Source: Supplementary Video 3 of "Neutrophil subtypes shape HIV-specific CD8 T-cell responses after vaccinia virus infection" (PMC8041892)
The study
The authors infect mice intraperitoneally with an attenuated vaccinia virus vector carrying HIV antigens (NYVAC-C with three viral genes deleted, "NYVAC-C Δ3") and study two neutrophil subtypes, Nα and Nβ, and their relation to CD8 T cells.

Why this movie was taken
It is one of a pair, one per neutrophil subtype, filming neutrophils together with CD8 T cells; this one shows Nα. It is multiphoton intravital microscopy of the spleen of a living, anaesthetised, infected C57BL/6J mouse, 4 to 5 h after infection. GFP neutrophils from donor mice were injected intravenously at infection and sorted by measured volume (Nα: below 1000 µm³); Nα are shown white/grey. CD8 T cells from previously immunised mice, labelled with CellTrace Violet and injected 16 h before infection, are cyan. Lines are computed cell tracks in the same colours. The yellow circle was added by the authors to mark a place of interest. Single panel; one image stack every 30 s; printed clock 0 to 48 min 30 s. Scale bar 100 µm.

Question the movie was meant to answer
How do Nα neutrophils and CD8 T cells move in the spleen, and do they come into contact, how often and for how long?

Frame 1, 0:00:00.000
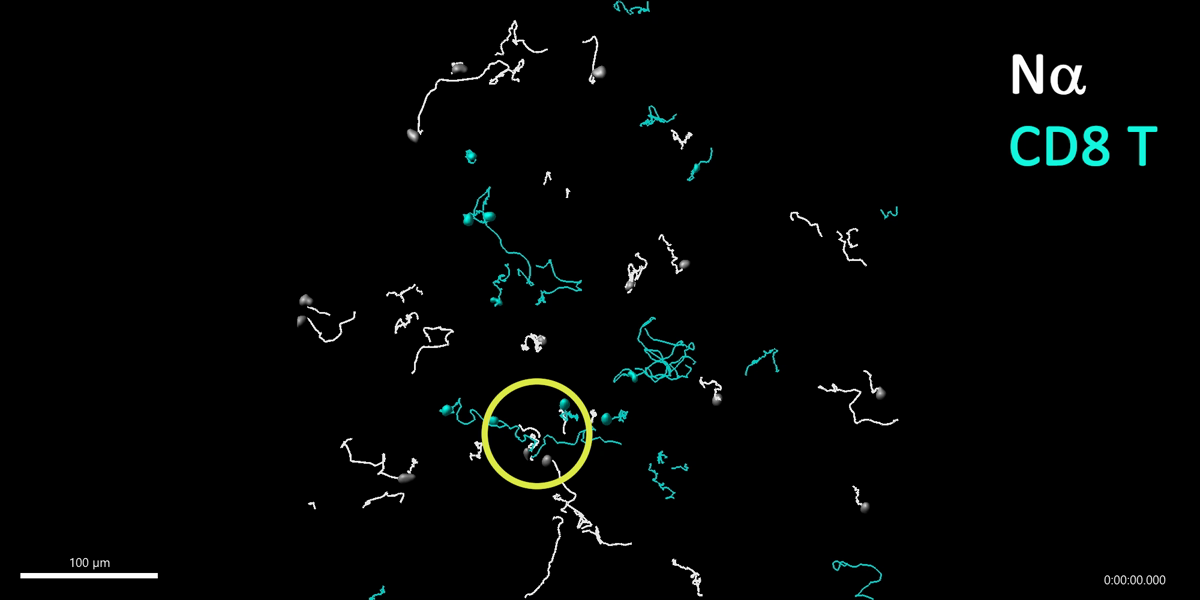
The spleen filters blood and hosts T cell responses, so here blood-borne neutrophils and antigen-experienced CD8 T cells can meet in one tissue. Neutrophils are fast innate responders that follow chemokines and inflammatory cues; CD8 T cells from immunised donors are known to crawl by actin-driven amoeboid motion, scanning cell surfaces for viral peptide on MHC class I, and to slow down when they find it. At 4 to 5 h after NYVAC-C Δ3, early innate inflammation is probably under way. The experiment asks whether Nα, the smaller-volume neutrophils, merely share this space with CD8 T cells or touch them, and for how long.

At the start, both populations are sparse and intermingled, with no large neutrophil swarm among the transferred cells. In the marked region, two Nα lie close together, while the nearest CD8 T cells are still some 30 to 40 µm away, so no contact is visible there. The tracks already extend beyond the cells, so they show paths still to be taken: some coil locally, others run for tens of micrometres, and Nα and T cell paths cross in the marked region. Crossing paths show shared territory, not simultaneous contact, and depth is flattened in this view.

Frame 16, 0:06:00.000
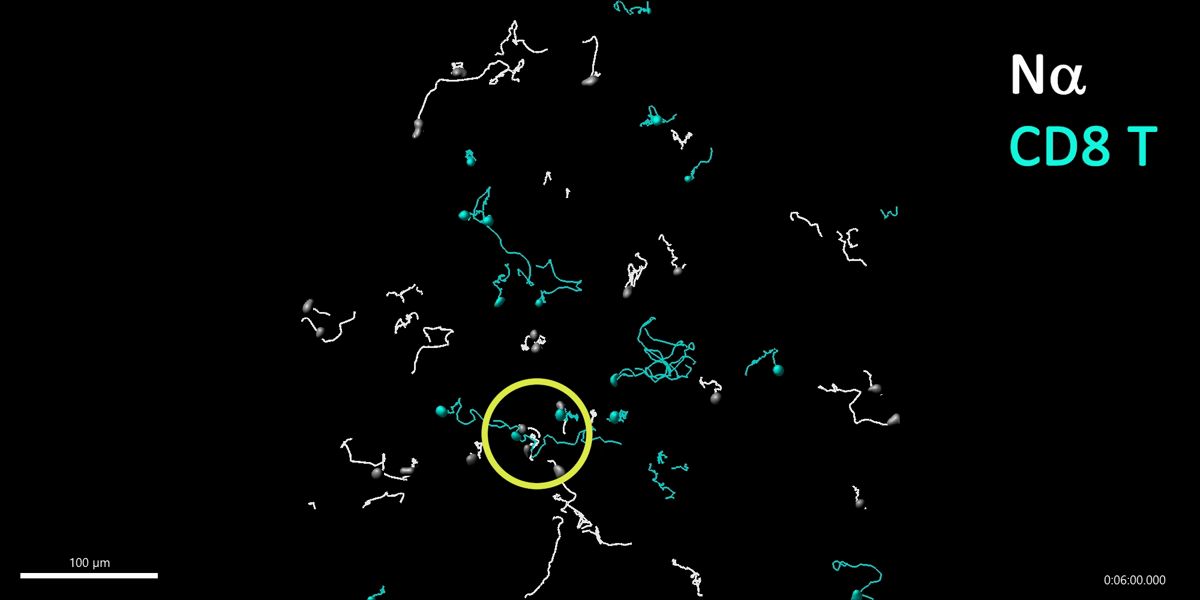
An Nα and a CD8 T cell have come together in the marked region and stay paired, so shared territory has now become close, apparent contact. The T cell crawls about 11 µm inward during the first two minutes, mostly in the second minute, and an Nα comes into view against its leading side at 2 min. The pair then stays adjacent to 6 min. The T cell partly covers the Nα around 4 min, then turns along it. Its crawling falls only modestly, from about 6 to 4 µm per minute, but the turning path cuts its net progress by more than half, so it is scanning locally rather than stopping. A second Nα lies against another nearby T cell from about 2 min and slides from its flank to its top by 6 min.

This local turning would fit adhesion or scanning of the Nα surface, possibly for viral peptide, but a third, unlabelled cell or a tight tissue space could also hold both. The depth-flattened view cannot prove membrane contact.

The two Nα that began as neighbours separate as one crawls away, so they were not stably attached. Most other cells of both types make only short local moves.

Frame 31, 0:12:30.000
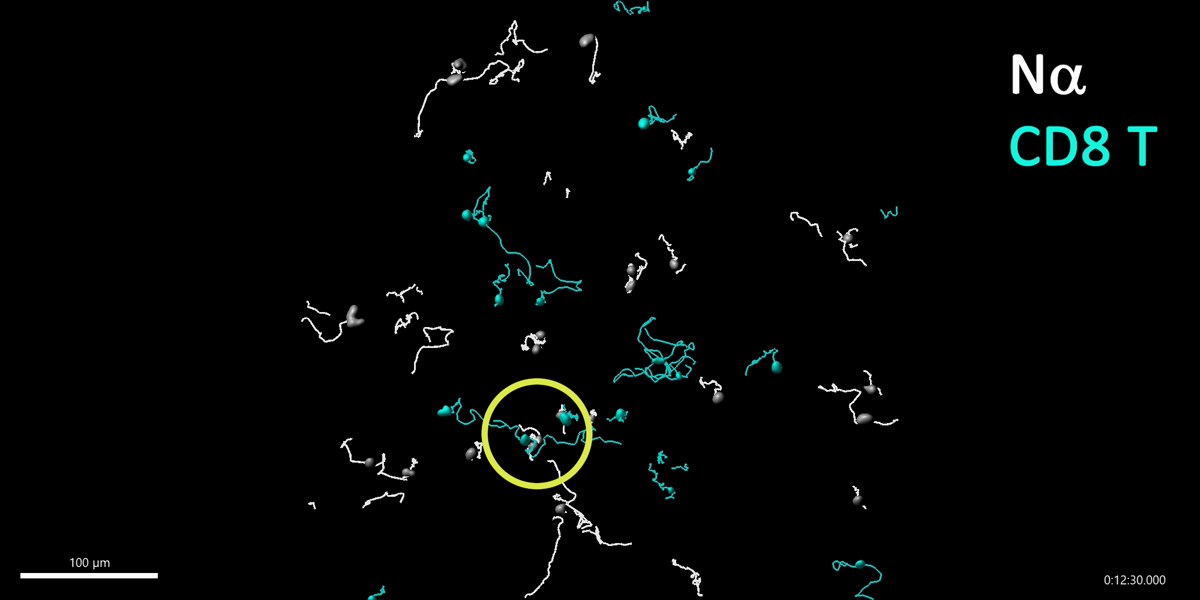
The marked CD8 T cell passes from one Nα to another, which fits mobile, serial scanning better than a rigid arrest. Its first partner stretches away from it at about 10 min, after some 8 min of apparent contact, and curves round to the far side of a second Nα. By then the T cell already lies against this second Nα, one of the original neighbours. The T cell slows meanwhile to about 2 µm per minute. In the Listeria-infected spleen, memory CD8 T cells that recognised antigen averaged 1.9 µm per minute and those that did not 4.0 [PMC8442869], so this pace fits antigen-dependent slowing without proving it; a confining stromal niche remains possible.

The second T cell's association is looser than it looked: its Nα stretches away at about 8 min, is mostly out of view between 9 and 11 min, and is against the T cell again by 12 min.

Nα are not generally immobile. One elongates and crawls almost 50 µm, reaching a nearly stationary Nα. Elsewhere two Nα converge until their rendered surfaces merge, so Nα also meet each other, perhaps through a shared chemoattractant. The Nα that left the marked region travels another 30 µm or so.

Among T cells, one roams through its looping path while several stay almost still without a visible Nα partner, so Nα contact cannot be the only reason T cells slow.

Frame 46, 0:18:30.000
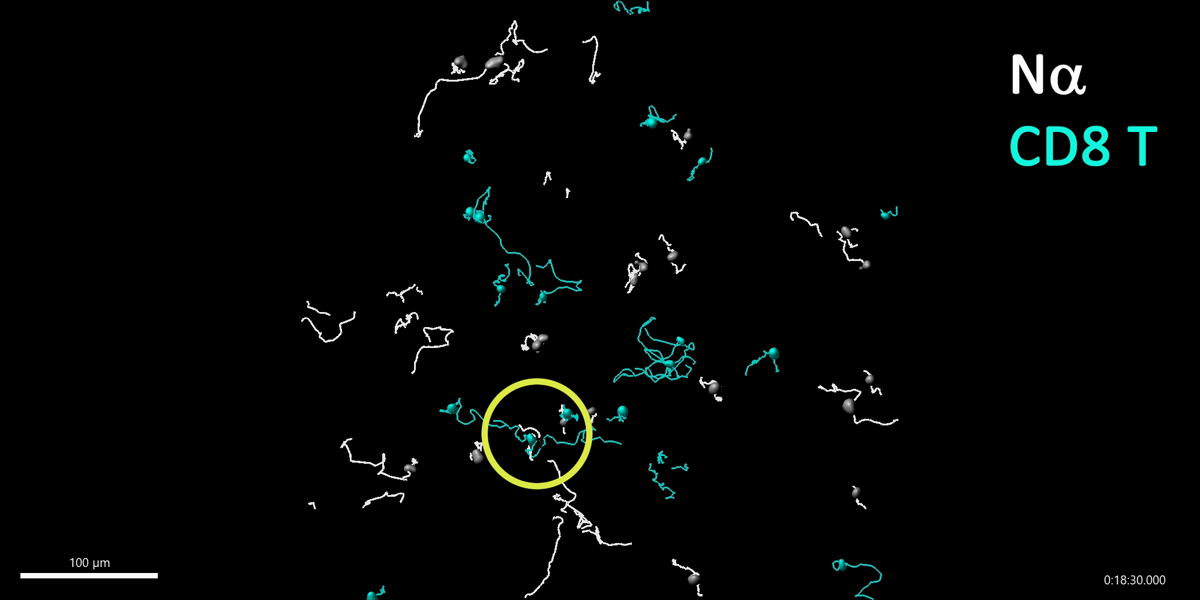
Both CD8 T cells in the marked region stay confined beside Nα, and both shift over them, again more like sliding, scanning contacts than rigid junctions. The first T cell backs off a few micrometres, then crawls onto the second Nα, so that by 18.5 min only a sliver of that neutrophil shows below it. The earlier partner remains a few micrometres to the side, dim and perhaps deeper. The T cell covers about 12 µm of path but only 4 µm net, so it keeps exploring one small spot. The second T cell keeps an Nα against it throughout, and the neutrophil slides from its flank to beneath it.

Nα crawl in bursts. The Nα that had reached a nearly stationary neighbour moves past it, covering about 20 µm in the first two minutes, so that meeting was transient. Another makes a similar dash, then pauses before disappearing. Several others also vanish, including the two that had merged, probably leaving the imaged depth or escaping detection; death cannot be inferred.

Two separate T cells are now visible among the looping tracks, so those loops need not be one cell's path.

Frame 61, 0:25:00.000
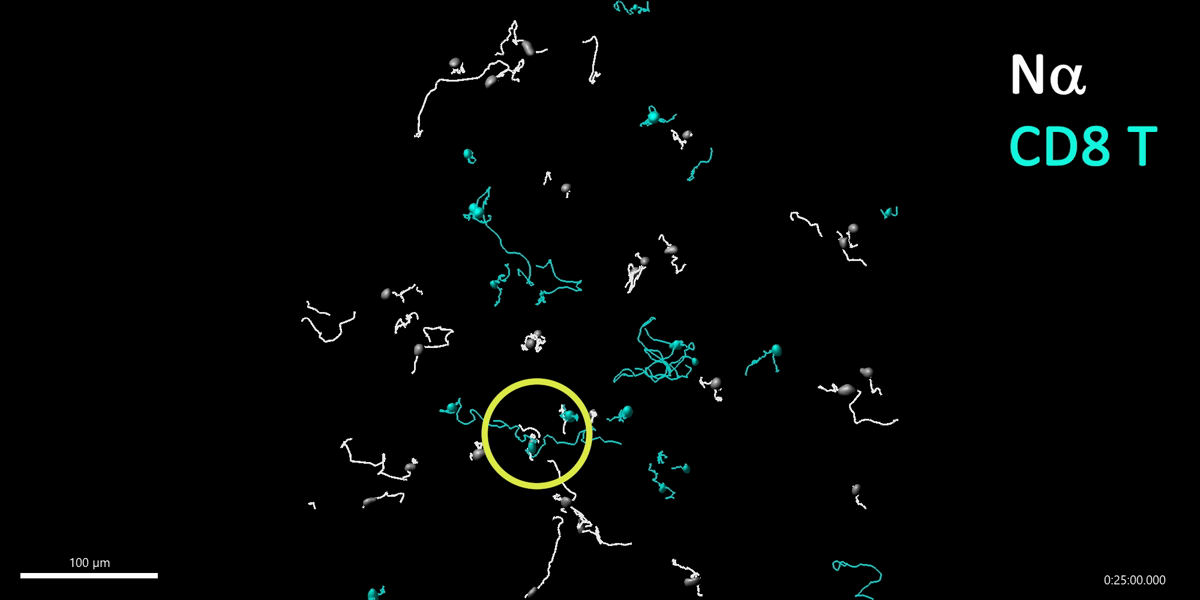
The second CD8 T cell loses its Nα because the neutrophil crawls off while the T cell stays, which shows a reversible contact rather than a durable junction. The Nα still touches it at 19.5 min, is detaching at 20 min, and by 22 min lies about 16 µm away, centre to centre, before it disappears from view. Their association therefore lasted about 17 min, with an interruption around 9 to 11 min. The T cell then moves only about 2 µm net, so its confinement outlasts its neutrophil; stroma, an unlabelled antigen-bearing cell or intrinsically slow motility could hold it.

The first T cell still lies over its Nα, part of which projects from under it at about 21 min. From 21.5 min no Nα can be told apart from it, so the partner may be hidden or gone, and this cell's slow creep of 6 to 8 µm cannot yet be called Nα-independent.

The Nα population turns over in the imaged volume, with several appearing at different sites, probably from other depths or through vessels. One of these elongates on arrival, crawls some 15 to 20 µm and rounds up. Among CD8 T cells, one crawls to the end of its path and disappears, while the looping tracks remain active.

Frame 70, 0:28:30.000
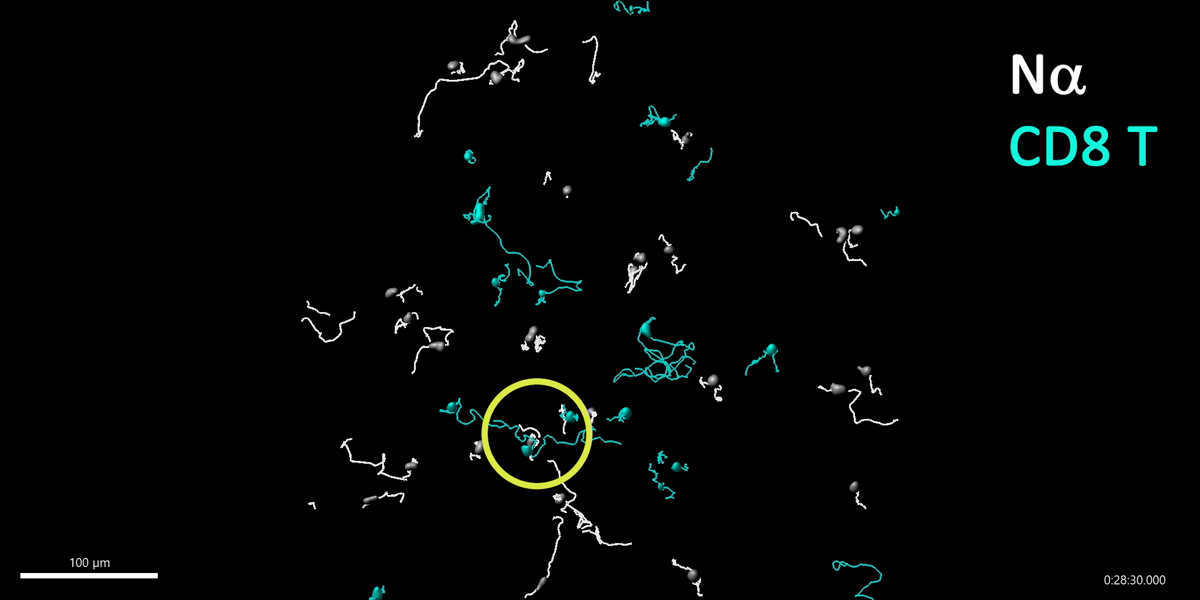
The first CD8 T cell slides off an Nα that it had overlapped in this view, and the neutrophil is visible against its upper edge from about 25.5 min to the end. The T cell shifts only 3 µm net, and the Nα emerges where the second partner had been, so most simply that partner was hidden behind the T cell, although a newly arrived Nα cannot be excluded. The second T cell still hardly moves and has no clear Nα partner, so something other than Nα contact probably restrains it.

A T cell on the looping path crawls more than 25 µm in 3.5 min and elongates as it goes, as expected for amoeboid motion, so CD8 T cells here can still travel freely. Elsewhere two neighbouring T cells draw together until their outlines merge into one long body, so T cells also pack against each other, or overlap in depth.

Nα also differ from one another. One elongates and moves about 15 to 20 µm, another nearby stays local, and one below the marked region disappears, probably into another depth. Two adjacent Nα elsewhere come together into a single elongated surface, which suggests close packing but cannot prove adhesion.

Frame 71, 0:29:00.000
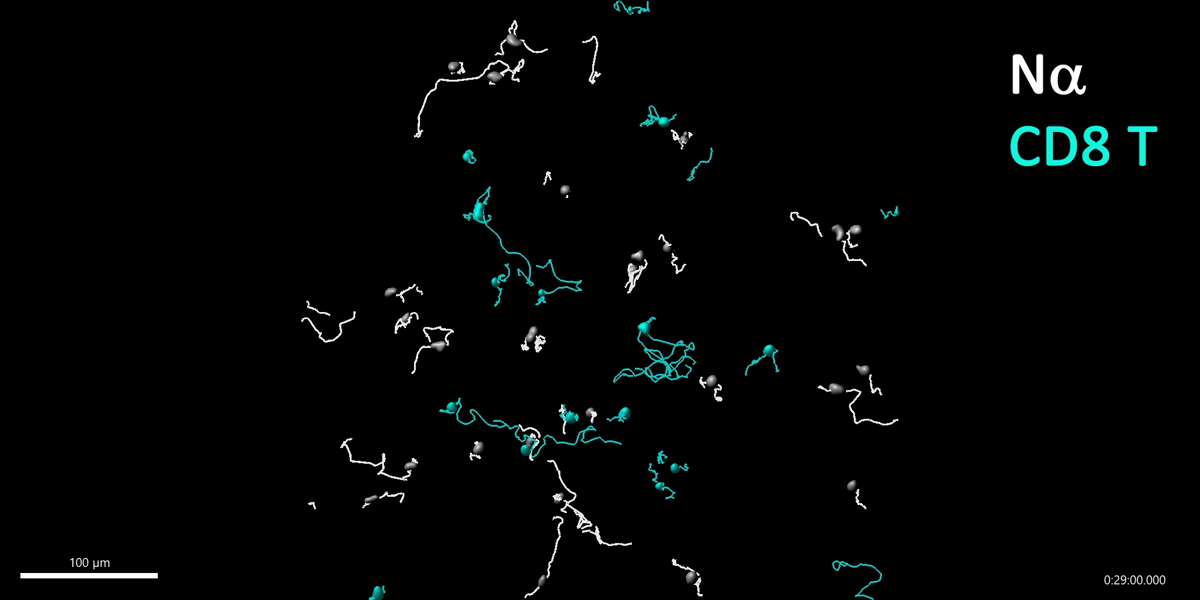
Over these 30 s the spleen's Nα and CD8 T cells hold their positions, so the local arrangement is stable on this short timescale. The first T cell stays within about a micrometre of its previous place and an Nα remains pressed against its edge, closer than one cell diameter in this flattened view. The renewed apparent contact is therefore more than a single-frame brush, though 30 s cannot distinguish adhesion from cells sharing a tight space.

With the authors' circle gone, an Nα near the second T cell is fully visible. Their centres lie roughly 15 µm apart with a gap between them, so they are neighbours, not an obvious contact pair. This supports the view that something other than sustained Nα contact keeps that T cell in place.

The looping T cell advances only a micrometre or two and looks more compact, perhaps a brief pause or turn in its amoeboid crawling, but one interval is too short to call it an arrest.

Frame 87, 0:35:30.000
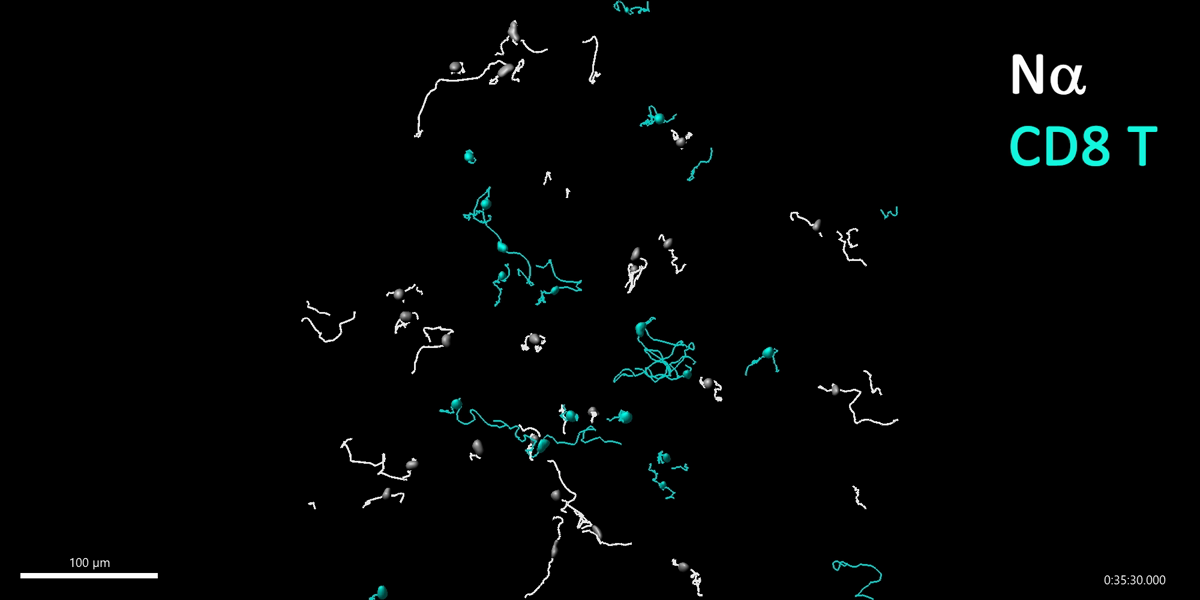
The first CD8 T cell changes Nα partners again as it starts to move. A new Nα appears at its lower edge at 29.5 min and stays against it to about 33.5 min. The T cell draws down towards this neutrophil and opens a gap of several micrometres from the upper Nα from about 31 min. Once the lower Nα is out of view, the T cell elongates and climbs the other side of the upper Nα, ending about 3 µm from it. It covers some 26 µm of path, again fitting brief serial contacts by a moving cell rather than one lasting junction. The second T cell stays put, its neighbouring Nα still separated by a gap.

Farther up, the merged T cell body resolves into two by 32 min: one remains while the other crawls away, ending roughly 30 µm off, so their closeness was reversible too. A looping T cell lingers and turns locally, extending its pause.

Nα remain heterogeneous: one crawls about 25 µm while many stay local. Around six Nα and at least two T cells vanish together between 29.5 and 30 min as the remaining cells jump about 2 µm, so this loss reflects a shift of the imaged volume, not cells leaving at once.

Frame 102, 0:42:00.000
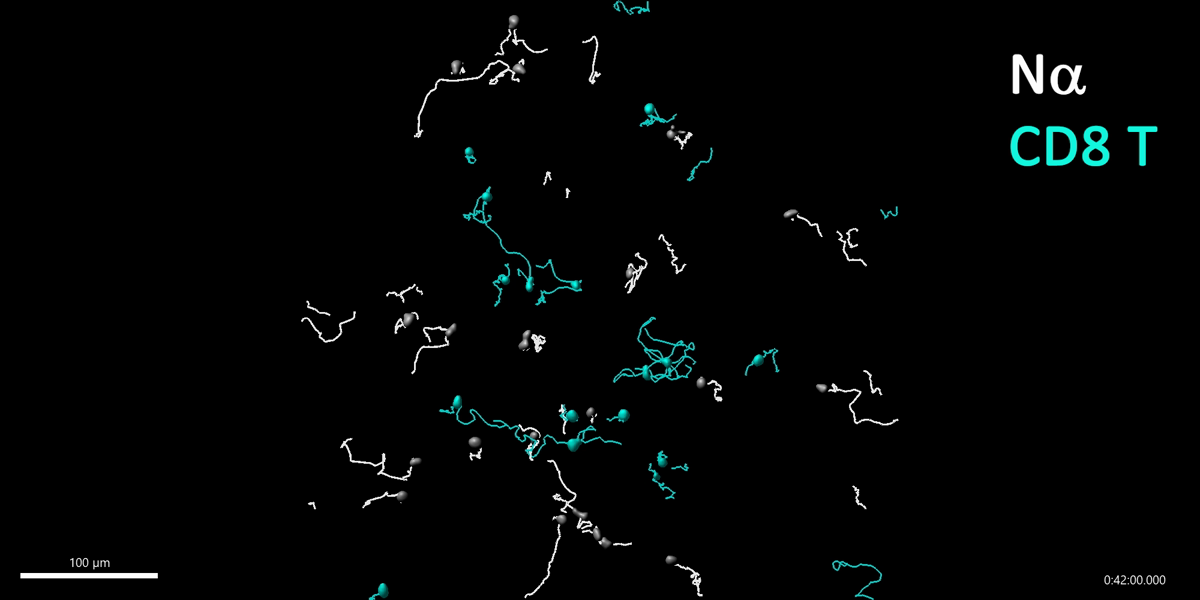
The first CD8 T cell touches the upper Nα once more, then leaves it and crawls off, so even repeated apparent contact stays reversible. It lies against the Nα from about 36.5 to 37.5 min, elongates away from it by 39 min, then leaves a clear gap. It travels about 22 µm net while the Nα stays almost in place, so here T cell motility ends the encounter. Its pace rises to nearly 5 µm per minute. The cause is unknown: perhaps it finished scanning, or lost a weak adhesion. The second T cell remains fixed without obvious Nα contact.

Other T cells need no visible Nα partner to change pace. The one that separated from its neighbour crawls another 30 µm or so, and a T cell near it advances about 15 µm and stops. Two T cells are clear within the looping paths and converge to about 15 µm.

Below, one Nα crawls about 20 µm toward several others, forming a loose row. A shared cue or tissue channel could guide them, but this is far short of a swarm.

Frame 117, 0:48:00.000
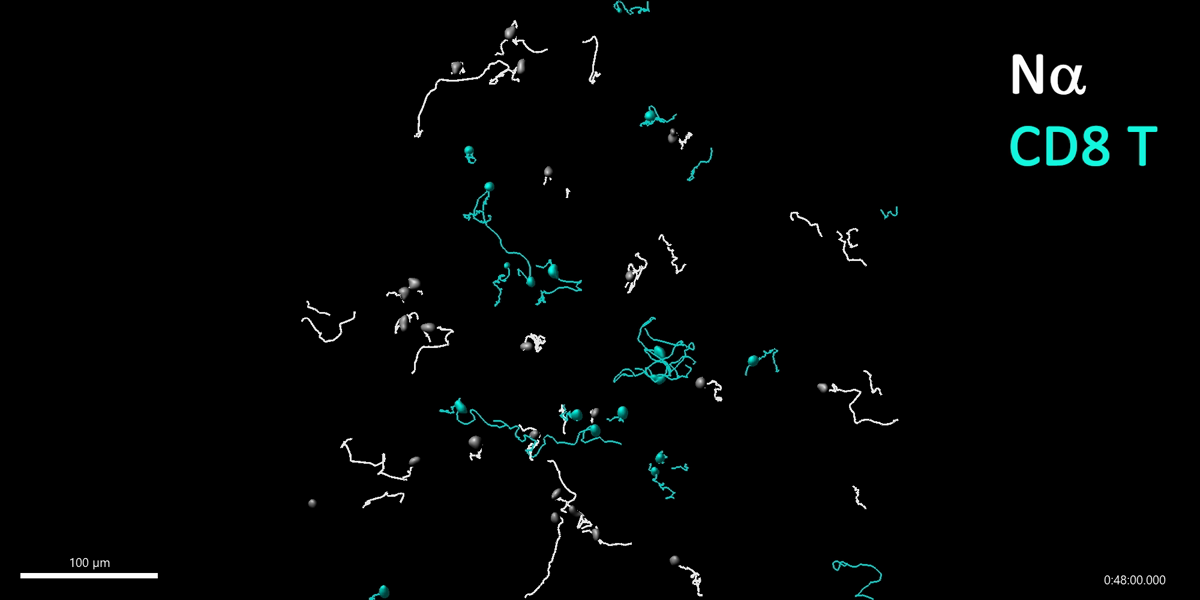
The first CD8 T cell keeps crawling after leaving its Nα, then pauses beneath a different one, the neighbour of the second T cell, without clearly touching it. It elongates, advances almost 20 µm by about 46 min and holds there until 48 min, with a gap of roughly 4 to 6 µm to the new Nα. The former partner stays behind. This near approach fits a T cell passing neutrophils along its path, but it may simply be following a tissue route, and its pause need not depend on Nα contact. The second T cell still barely moves.

Farther up, the T cell that had crawled away from its neighbour now stays put for the whole interval. Another T cell close by holds still for about three minutes, then elongates and doubles back some 20 µm with no visible Nα beside it. Such stop-and-go reversal fits intrinsic amoeboid searching. The two looping T cells remain close and shift locally.

The Nα row loosens rather than growing, which weakens the idea of a sustained, shared attraction. Elsewhere Nα appear, including an adjacent pair, and others vanish, probably by changing depth.

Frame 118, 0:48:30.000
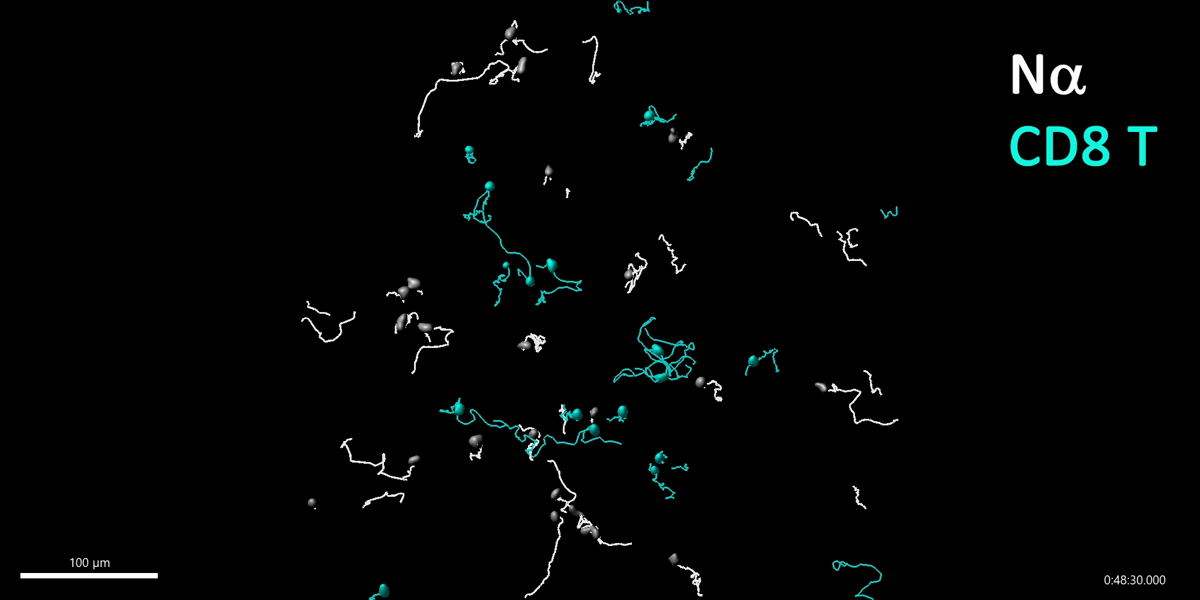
Over these last 30 s the spleen cells mostly hold position, so the interval adds no clear Nα-CD8 contact. The first CD8 T cell stays almost still beneath the neighbouring Nα, about 6 µm from it, so this remains a near approach. The second T cell also remains in place.

In the loose row below, another Nα appears against one already there, probably by changing depth. Nα can therefore still gather in pairs, but a single arrival does not show swarming. Farther up, one CD8 T cell creeps roughly 4 µm without a visible Nα beside it, fitting independent amoeboid motility.

Across the movie, a few Nα and CD8 T cells make close, apparently reversible contacts, from about a minute to more than ten, and the first T cell meets several Nα in turn, while many others move or pause apart. Whether any contact carries antigen or signals cannot be read from these tracks.

